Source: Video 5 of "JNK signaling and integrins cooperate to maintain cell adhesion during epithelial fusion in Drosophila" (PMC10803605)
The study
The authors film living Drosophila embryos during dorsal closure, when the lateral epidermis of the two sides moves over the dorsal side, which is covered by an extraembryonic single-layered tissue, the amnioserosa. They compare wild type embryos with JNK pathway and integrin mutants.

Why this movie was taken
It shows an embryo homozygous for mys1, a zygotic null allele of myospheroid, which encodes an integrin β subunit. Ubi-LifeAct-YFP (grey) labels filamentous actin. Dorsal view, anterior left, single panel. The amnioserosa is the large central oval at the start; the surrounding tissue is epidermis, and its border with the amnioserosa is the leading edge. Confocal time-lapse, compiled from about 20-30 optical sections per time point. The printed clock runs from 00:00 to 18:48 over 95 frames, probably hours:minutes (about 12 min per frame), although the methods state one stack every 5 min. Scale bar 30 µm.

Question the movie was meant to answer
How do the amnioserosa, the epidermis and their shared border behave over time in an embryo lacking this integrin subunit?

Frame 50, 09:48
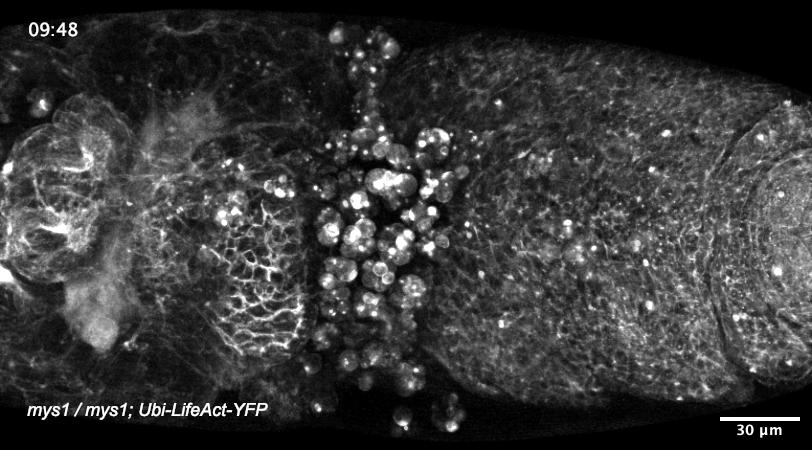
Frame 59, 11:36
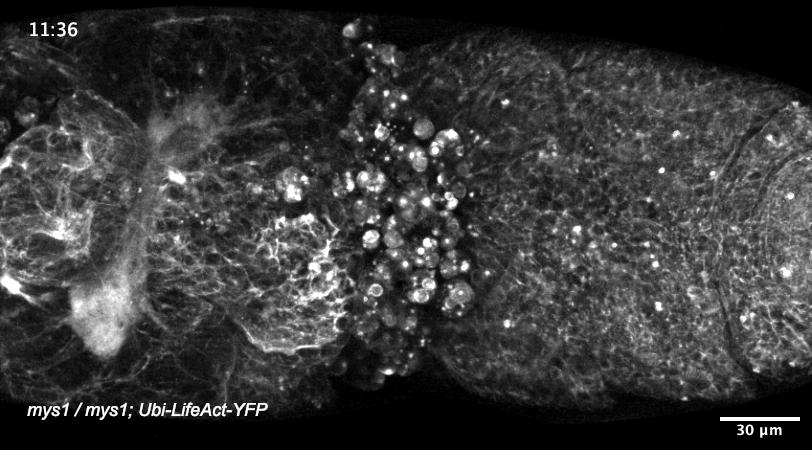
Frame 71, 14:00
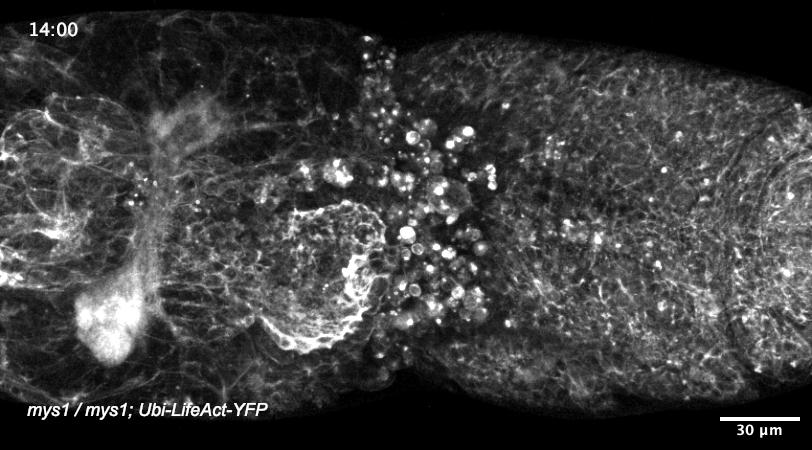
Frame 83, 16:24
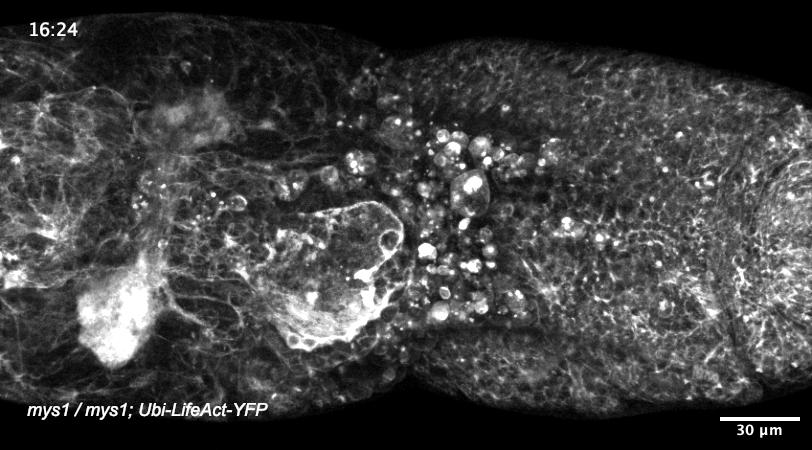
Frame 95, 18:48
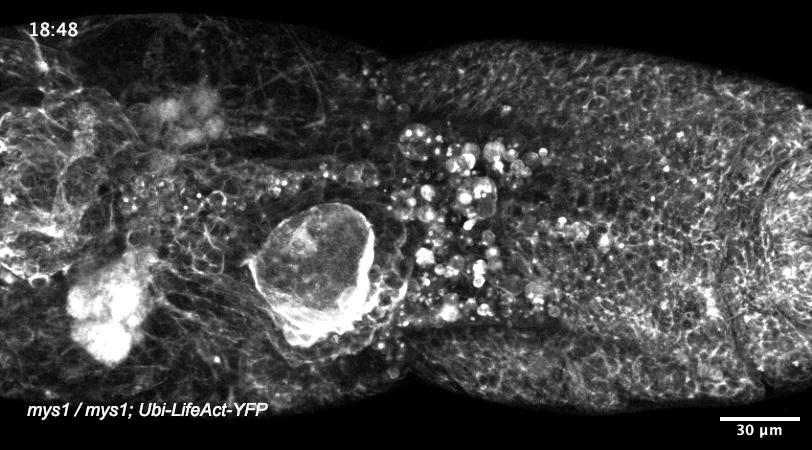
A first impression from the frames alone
An F-actin network is cleared into a scalloped border that later smooths into a closed, capsule-like outline. Frames: bright polygonal edges gather into an arc at 11:12-12:12, a scalloped border encloses a region of granular F-actin by 14:00, clumps at an indentation merge by 17:36, and a smooth outline of about 45 by 55 µm with a thick belt on one side remains at 18:48. Inference: this resembles purse-string rounding of an epithelial boundary and may be a midgut lumen, a gut closing around yolk, or a wound in the exposed tissue. If it is a purse string, a mys1 embryo carries out closure-like actin remodelling inside while its dorsal epidermis never recloses.

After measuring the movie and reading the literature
Actin-lined body rounds up inside exposed fly tissue
In one fly embryo lacking an integrin, an actin honeycomb on exposed internal tissue, probably gut, gives way to a scalloped rim, and the body inside it becomes smooth and pulls away from neighbouring cells on its right side; no hole is seen to close.

What is missing comes first. There is one event in one embryo, no marker of gut, muscle or yolk, no depth, and no opened wild type. Cause, tension and tissue identity are therefore untested.

What is seen: after the back of this mys1 embryo opens, a lobe of internal tissue carries a honeycomb of actin from frames 27-31. Its centre clears at frames 57-63, a scalloped rim stands out at 65-78, clumps at an indentation fuse by 84-88, and a smooth body of 54 by 46 µm is left at frame 95. Saturation adds to the apparent belt.

Two parts of the first reading need correction. The honeycomb is not special to this embryo: it is larger in a second mys1 movie and present as a small patch in wild type. It is probably ordinary midgut actin, which a review places at both apical and basal surfaces by stage 15. And transport of the honeycomb into the rim is not shown: flow is mostly common drift, and total signal rises.

The late step is the informative one, and it is narrower than it first looked. From frame 84 to 95 the rim moves from 38.2 to 25.1 µm on one ray while the line outside stays near 43 µm. A test on 24 rays finds such separation clearly on 4 (3 fully automatic) and partly on 2, all on the right and lower side; several upper-left lines move outward. On one ray the neighbour moves in with the rim. A tether on the left is drawn in, and the belt's fibres become aligned. Perimeter falls from 186 to 158 µm by frame 93 and then rises slightly. I accept smoothing, rounding and one-sided separation. I do not accept closure, as no gap is seen to be covered.

My preferred explanation, about 40%, is that an inner gut-associated body partly loses contact with its neighbours and rounds up, in line with the known detachment of longitudinal gut muscle in βPS mutants. A shift or tilt of a domed sac in projection is a close rival at about 30%, and the opposite movements on the two sides favour it.

The full sequence is in 0 of 5 other movies; Movie 9 ends too early and Movie 11 offers no equivalent view. The paper mentions gut extrusion and shows a rounded mass in fixed embryos (Fig. 4K-M), but nothing on this rim in what I read.

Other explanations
1. Projection, tilt or shift of a domed sac, about 30%. For: strong common translation, depth lost; rim moves in on the right and out at the upper left, as a shift would give. Against: clumps fuse, outline smooths, and the left-hand tether is drawn in to the right, not pushed left.
2. Purse-string closure of a gut opening or wound, about 12%. For: perimeter falls 186 to 158 µm (frames 79-93), belt aligned, and at 40° the neighbour is drawn in with the rim. Against: no gap is seen to be covered; area at frame 95 (1653 µm²) equals that at frame 66 (1656 µm², rough); one-sided belt; on 4 of 24 rays the neighbour does not follow.
3. Rupture and retraction of gut epithelium exposing yolk, about 12%. For: centre clears as the rim thickens. Against: no spilled yolk or recoil seen; yolk unmarked.
4. Dying extruded tissue compacting, about 6%. For: the paper describes dying extruded tissue. Against: aligned actin fibres grow over hours.

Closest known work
Nearest opened: PMC3174947 (passages read): in βPS mutants the longitudinal gut muscle fibres detach from the visceral mesoderm at stages 15-16. Same gene and theme of gut layers separating. Left as new: only the live sequence honeycomb, scalloped rim, smooth body in one embryo, with layers unidentified.
PMC10803605 (source, passages read): gut extrusion in mys1, without this sequence.
PMC9281564 (review, passages read): midgut actin both apical and basal by stage 15, brush border at 16-17, integrins needed for gut migration and visceral muscle; accounts for a normal honeycomb.
PMC11977022 (passages read): normal midgut constriction; no particular actin organisation identified in the constricting cells.
PMC6209374, PMC8167899, PMC4365492: search openings only, not opened.

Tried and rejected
All-round separation of inner body from outer shell: tested on 24 rays and not supported; it is confined to the right and lower side. Duplicated frames: none found. Brightness scaling: cannot explain the change of shape, does affect belt brightness. Optical flow as proof of actin transport: mostly common translation. Frame-to-frame correlation (0.67 to 0.87 in the mutant, 0.14-0.23 in wild type, which moves and turns) does not test gut muscle activity. Outline trace is weak on the left before frame 84. Searches for gut rupture with actin rings, yolk-cell actin and gut without integrins gave no match.

